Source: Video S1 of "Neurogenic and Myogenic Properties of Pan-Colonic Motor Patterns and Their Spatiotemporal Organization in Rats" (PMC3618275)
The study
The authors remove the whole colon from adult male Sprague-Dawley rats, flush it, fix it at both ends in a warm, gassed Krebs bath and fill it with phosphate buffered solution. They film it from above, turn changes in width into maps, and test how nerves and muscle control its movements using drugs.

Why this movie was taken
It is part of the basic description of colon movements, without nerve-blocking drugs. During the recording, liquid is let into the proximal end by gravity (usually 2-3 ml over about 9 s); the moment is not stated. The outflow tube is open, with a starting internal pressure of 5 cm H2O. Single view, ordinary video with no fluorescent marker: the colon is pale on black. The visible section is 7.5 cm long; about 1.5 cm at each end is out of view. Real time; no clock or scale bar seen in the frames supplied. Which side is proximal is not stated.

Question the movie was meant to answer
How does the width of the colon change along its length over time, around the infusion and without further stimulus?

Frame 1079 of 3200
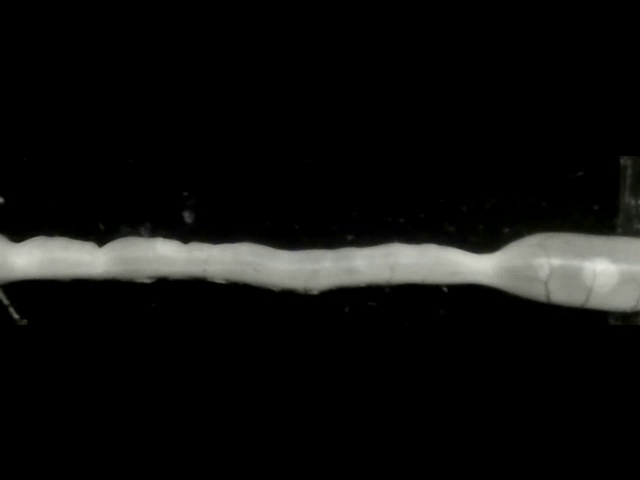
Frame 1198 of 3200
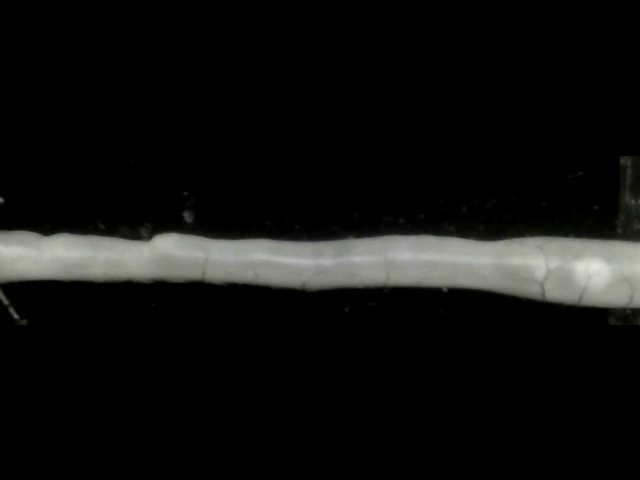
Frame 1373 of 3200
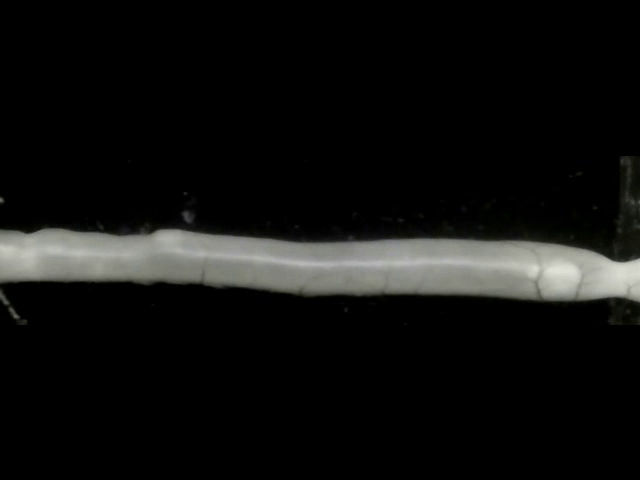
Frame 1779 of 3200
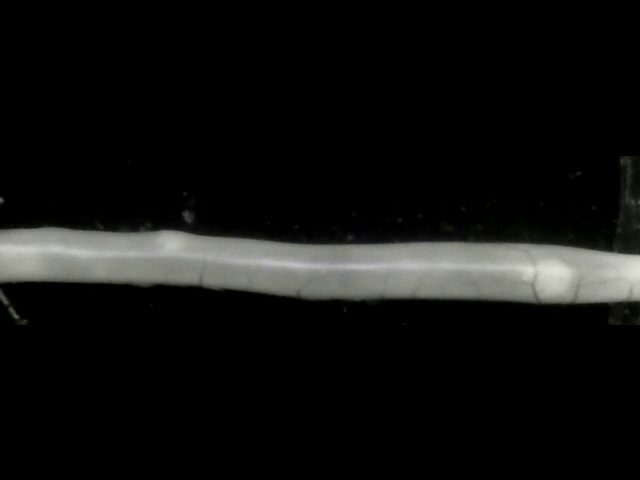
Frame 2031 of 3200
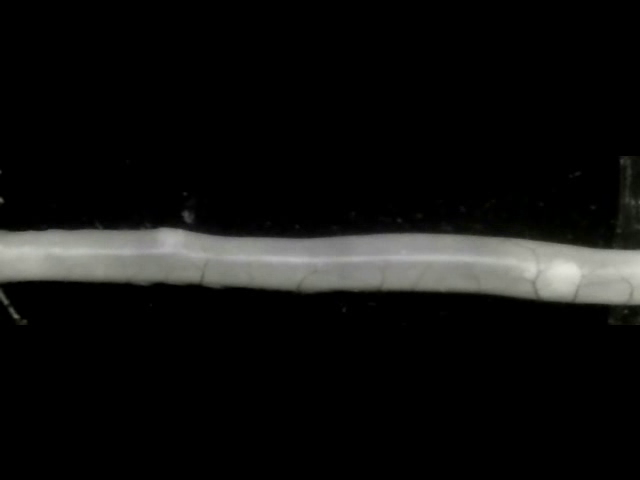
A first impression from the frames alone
Contraction spreads in sequence but most of the sleeve lets go nearly together, about 70-80 frames after the front stalls. Frames: the first wave enters near 595, stalls near 979 and widens along most of its length near 1050. The second enters near 2035, stalls near 2323 and releases near 2400. The proximal wall is therefore held for about 455 and 365 frames, while stall-to-release is about 71 and 77 frames; the leading few millimetres reopen earlier. Inference: release follows the end of recruitment better than a fixed local contraction time. A shared off signal, loss of stretch-driven excitation once the gut is empty, or returning fluid pressure could each do this. There are only two waves.

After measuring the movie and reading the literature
Colon squeezes in sequence but relaxes almost together
In an isolated rat colon, a squeezing wave closes the tube point after point and holds it shut, then most of the closed length opens within a short time; the authors already describe this sudden relaxation, and what triggers it is untested.

What cannot be settled comes first. The cause of release needs pressure records, a clamped outlet or blocked inhibitory transmission on the same waves, and none can be run on these movies. The stall-to-release delay rests on two waves of one colon. Fluid return leads release in only 3 of 5 sleeves.

The rat colon's long distance contraction is not a moving ring: behind the advancing front the gut stays shut as a closed sleeve. Does the sleeve let go in the order it closed?

It does not, in 4 of 4 single contractions measured. In the main movie, steepest narrowing is spread over SD 78 and 47 frames and steepest widening over SD 20 and 12; in S2 and S4 widening SD is 14 and 8. Proximal wall is held 498 frames in wave 1, distal wall about 190, so a fixed local duration fails. The front stops at about 967-991 and 2311-2335 and the sleeve is half open at 1051-1069 and 2395-2413 over most thresholds, near the first reader's figures. 'Nearly together' is precise for wave 2 and loose for wave 1, which opens first mid-sleeve and late at the distal neck. In the tandem contraction of S3 the distal sleeve opens piecemeal. Artefact checks were clean.

Does returning fluid open it? Distal width rises before sleeve width in both main waves (by 12-24 frames at 5%, 36-42 at 20%) and in S2 (72 frames at 5%); S4 is unresolved and the S3 distal sleeve is reversed. The bulge had been almost as wide earlier without opening the sleeve. I infer a muscle relaxation that fluid exposes and may assist. Nerve activity is not essential for an abrupt end: vertical edges persist under tetrodotoxin with carbachol (Fig 3e) and Table 1 velocities match. But edges are less clean in lidocaine with bethanechol (Fig 4c), and relaxation slows with granisetron and bethanechol (Table 2), so nerves may shape it.

The authors already report the core: sustained contraction, then 'complete and sudden relaxation of the whole contracted colon', starting distally, with backflow, at about 10 mm/s against 3.5 for contraction, plotted in Figs 1 and 2a. The nearest outside paper opened, on rabbit distal colon, describes roughly 4 s of contraction at each point and passive backflow afterwards; the long, position-dependent hold here differs.

Verdict: real and repeated, but described by the source. What remains is a two-wave delay and a fluid lead in 3 of 5 sleeves, with cause untested.

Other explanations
1. Passive reopening by backflow as tone fades: about 0.25. For: fluid first in 3 of 5 sleeves, distal tip first. Against: mid-sleeve before neck in wave 1; S3 distal sleeve reversed. Decisive test (hold outflow pressure or clamp outlet) cannot be run on the movies; the paper says content also flows back with the outlet obstructed, which does not exclude redistribution inside the gut.
2. Shared neural off-signal without a fluid role: about 0.2. For: wave 2 has no resolvable sweep. Against it being necessary: vertical release edges remain in TTX + carbachol (Fig 3e), and Table 1 relaxation velocity is 10.1 mm/s under nerve block plus bethanechol versus 10.4. Speaking the other way: in lidocaine + bethanechol some edges are curved or sloped (Fig 4c), and after granisetron + bethanechol relaxation slows to 4.3 from 9.4 mm/s (Table 2), so nerves may sharpen it.
3. Fixed local contraction time: about 0.03. Against: hold falls from 498 to about 190 frames along the gut.
4. Artefact: about 0.02.
Loss of stretch-driven excitation once empty is not separable from the best explanation.

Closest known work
Nearest: PMC3618275, the source (opened). It describes, plots and quantifies the same phenomenon. Difference: it gives an oral relaxation wave of about 10 mm/s; here wave 2 shows no measurable sweep in the visible sleeve and wave 1 is patchy.
PMC3997013 (opened, termination section read): rabbit distal colon; active contraction lasts about 4 s at any point, fluid flows passively back afterwards, removing distension. Same: backflow and loss of distension at the end. Differs: a limited local duration, whereas here hold varies more than twofold; and fluid follows contraction rather than leading release.
PMC5307310 (opened, passages): rabbit LDCs fade slowly (20-137 s).
PMC11101669 (opened, passages): same rat preparation, backflow repeated, no release-timing analysis in passages read.
PMC8355373 (opened, passages): synchronised enteric input in mouse colon; not about termination.
Left as new: only the stall-to-release interval (2 waves) and the fluid lead (3 of 5 sleeves), both small increments.

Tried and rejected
Duplicate frames, frozen codec blocks, background jumps: none found. Fixed local contraction time: rejected. Distal-to-oral sweep as the only rule: weak in wave 1, absent in wave 2, mixed sign in S2. My earlier claim of a 60-72 frame fluid lead: it ran from the volume minimum to frank opening; onset-to-onset it is 12-24 frames at 5% and 36-42 at 20%, so I narrowed it. Fluid lead as general: not upheld (S3 distal reversed, S4 unresolved). Distal bulge width as the trigger: not upheld. The 50%-of-baseline release measure: discarded because slow refilling and ripples scatter it. Absolute seconds: frame rate not decoded; about 18 frames/s is a by-eye inference from Fig 1a.

